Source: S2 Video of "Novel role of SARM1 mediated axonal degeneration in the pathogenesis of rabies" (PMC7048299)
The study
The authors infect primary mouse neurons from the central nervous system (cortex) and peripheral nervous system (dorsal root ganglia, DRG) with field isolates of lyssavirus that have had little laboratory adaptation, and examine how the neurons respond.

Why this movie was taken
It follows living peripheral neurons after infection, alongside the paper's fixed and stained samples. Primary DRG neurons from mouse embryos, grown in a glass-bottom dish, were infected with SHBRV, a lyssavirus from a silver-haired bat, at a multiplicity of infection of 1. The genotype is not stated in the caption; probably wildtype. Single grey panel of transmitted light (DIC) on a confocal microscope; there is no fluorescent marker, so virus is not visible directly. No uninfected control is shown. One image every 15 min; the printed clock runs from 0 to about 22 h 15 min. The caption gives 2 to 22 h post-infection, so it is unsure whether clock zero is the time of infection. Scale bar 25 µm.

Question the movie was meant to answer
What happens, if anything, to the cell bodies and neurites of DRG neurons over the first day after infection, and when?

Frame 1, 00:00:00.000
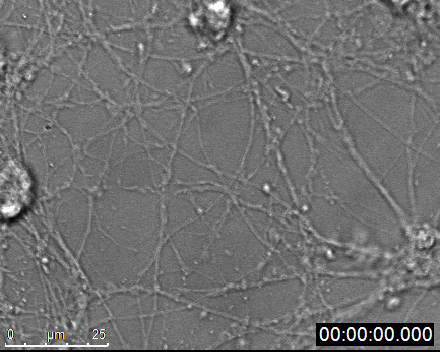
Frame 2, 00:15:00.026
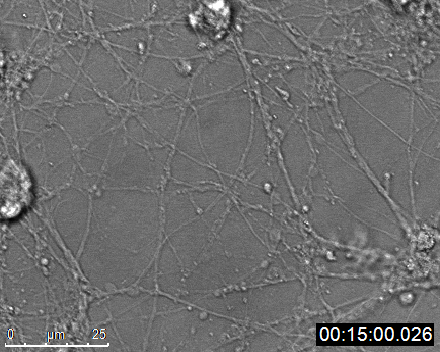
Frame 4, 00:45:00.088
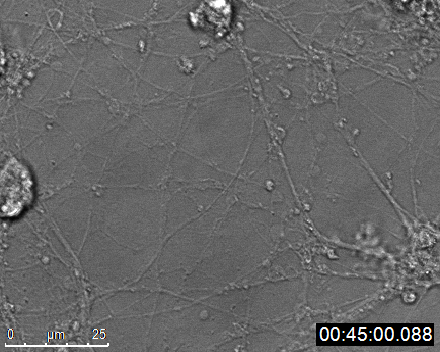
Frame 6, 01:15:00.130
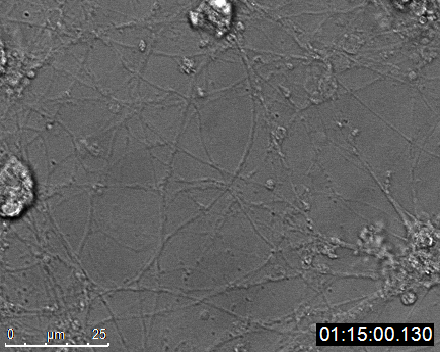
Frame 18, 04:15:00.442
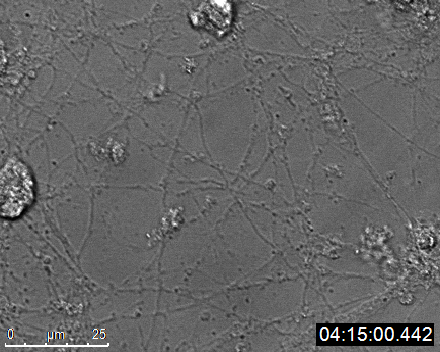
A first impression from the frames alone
Soma interiors turn coarsely granular in about the first hour, then stay nearly frozen for some 20 h. In the first frames the left soma has a smoother interior with a bright lower patch. By 45-75 min it is coarsely granular, and much the same granule pattern can be followed to the end while axons break around it. Living neuronal cytoplasm normally rearranges within minutes. An intact outline with a fixed interior therefore suggests that soma activity was lost before most axons failed, the opposite of a simple 'axons die, somata survive' reading. This is inference, because the focal plane was still settling during the change.

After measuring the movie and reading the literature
Neuron bodies sat almost motionless as axons crumbled
In this one film, two of two measurable nerve cell bodies keep nearly the same speckled pattern for about 20 hours while many axons around them break, but whether they were dead, why, and since when was not tested, and the early "smooth to granular" change is largely the microscope's focus moving.

What could not be tested comes first: there is no living, uninfected cell body filmed the same way, no viability dye and no focal stack. The film can show that cell bodies were still, not that they were dead or that virus stopped them.

A living neuron's cell body is restless: in motor neurons mitochondria move within minutes and mix with those of the neurites by 18 h. In this film, 2 of 2 measurable DRG cell bodies are nearly still. Across 17 four-hour intervals, the median granule displacement is zero pixels in 17 for the top cell and in 11 for the left, never above one pixel (about 0.24 um), and at most 7% of patches move over two pixels. Injecting one pixel of random motion lowers correlation to 0.76, against 0.88-0.96 observed. A debris clump shifts more in most intervals.

They are not wholly frozen. Between frames 2 and 7, and between 7 and 90, 18-30% of patches move over two pixels; from 61 to 90 the somata move as much as debris. The left body is displaced around frame 36, returns, and slowly changes outline; texture contrast rises throughout.

The early smooth-to-granular change cannot be used as a clock. Bright specks fade or turn dark over frames 1-8, as expected if focus moves, and after a simple shift the later pattern already matches frame 2 at 0.75-0.78. My earlier blur-kernel argument fell away once images were aligned. A real change is not excluded: frame 1 matches only at 0.58-0.69, and a bright patch fades.

Order is judged by eye. Many thin neurites last to 5-7 h and are broken by 8-12 h, but thick bundles are beaded from the start and mostly gone within two hours.

The paper reports selective neurite loss and calls cell bodies unaffected, from cortical nuclei and TUNEL. No figure shows a DRG cell body. Against soma death, infected cortical cultures make viral protein and high titres at 24 h, and human neurons showed no cytopathic effect. Stalling before breakage is known in cut DRG axons.

My reading: two probably inactive cell bodies of unknown cause and onset, with handling or stage damage likelier than virus. The film does not show these two somata surviving, nor dying first. Calcein and propidium with focal stacks, in infected and mock dishes, would decide.

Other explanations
1. Real granulation at 0-1 h on top of the focus change. For: fading patch, contrast rise, f1 match only 0.58-0.69. Against: pattern already r 0.75-0.78 at 15 min after a shift alone; specks change contrast together. Likelihood 0.35.
2. Somata alive; texture is surface relief, attached debris or packed vacuoles. For: no live control; slow deformation and displacement of the left soma. Against: no granule motion seen at 4 h in 2 of 2. Likelihood 0.3.
3. Damage not caused by virus (stage conditions, light, unhealthy cells). For: beading and stillness within about an hour of a recording captioned as starting 2 h post-infection, early for replication (inference). Against: fixed mock cultures are intact at 24 h, though they were not filmed. Likelihood 0.5.
4. Virus/SARM1 energy collapse reaching the soma. For: ATP loss and mitochondrial stalling precede breakage in cut DRG axons; rabies M lowers ATP. Against: timing, no marker, axonal evidence only, infected cultures productive at 24 h. Likelihood 0.2.
5. Repeated frames or compression: excluded as the cause; frame differences stay about 7-9 grey levels and debris moves.

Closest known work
Nearest: PMC8612704 (opened): mouse DRG neurons, SARM1 activity causes ATP loss, then mitochondrial stalling, then calcium entry and membrane failure. Same cell type and stalling before breakage; differs in being cut axons, fluorescent, no virus, no soma. What is left as new is only a descriptive note: 2 somata with near-still texture in a lyssavirus-exposed DRG dish.
PMC7048299 (source, opened): same movie; says neurites are selectively lost; no soma motion.
PMC4850707 (opened): energy loss arrests organelles and makes cytoplasm solid-like, mainly yeast.
PMC3368829 (opened): live motor neuron somata exchange mitochondria; used as expectation, other neuron and label.
PMC10936203 (opened at passages): rabies M lowers ATP and NAD, degrades microtubules.
PMC11172210 (opened at passages): rabies pyroptosis; CVS-24-infected neurons with disordered organelles and vacuoles.
PMC7232326 (opened at passages): same group, human neurons, no cytopathic effect at 72 h; speaks against soma death.
PMC9043327 (search result only): Zika and SARM1.
10 searches of open titles and abstracts; absence is not proof.

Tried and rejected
Blur-kernel test of a check as proof of focus: rejected, its gain was registration. Ridge index for neurites: does not fall at the visible loss. S1 as repeat: no suitable soma. Debris as a motionless standard: it moves and accretes, so injected motion was used. Single late-dark speck selection: sign partly built in, so early-bright specks were also tested. My first statement that soma texture never decorrelates faster than debris and that consecutive r stays at 0.91 or above: withdrawn (f31-35 and f61-90; minima 0.86-0.87).

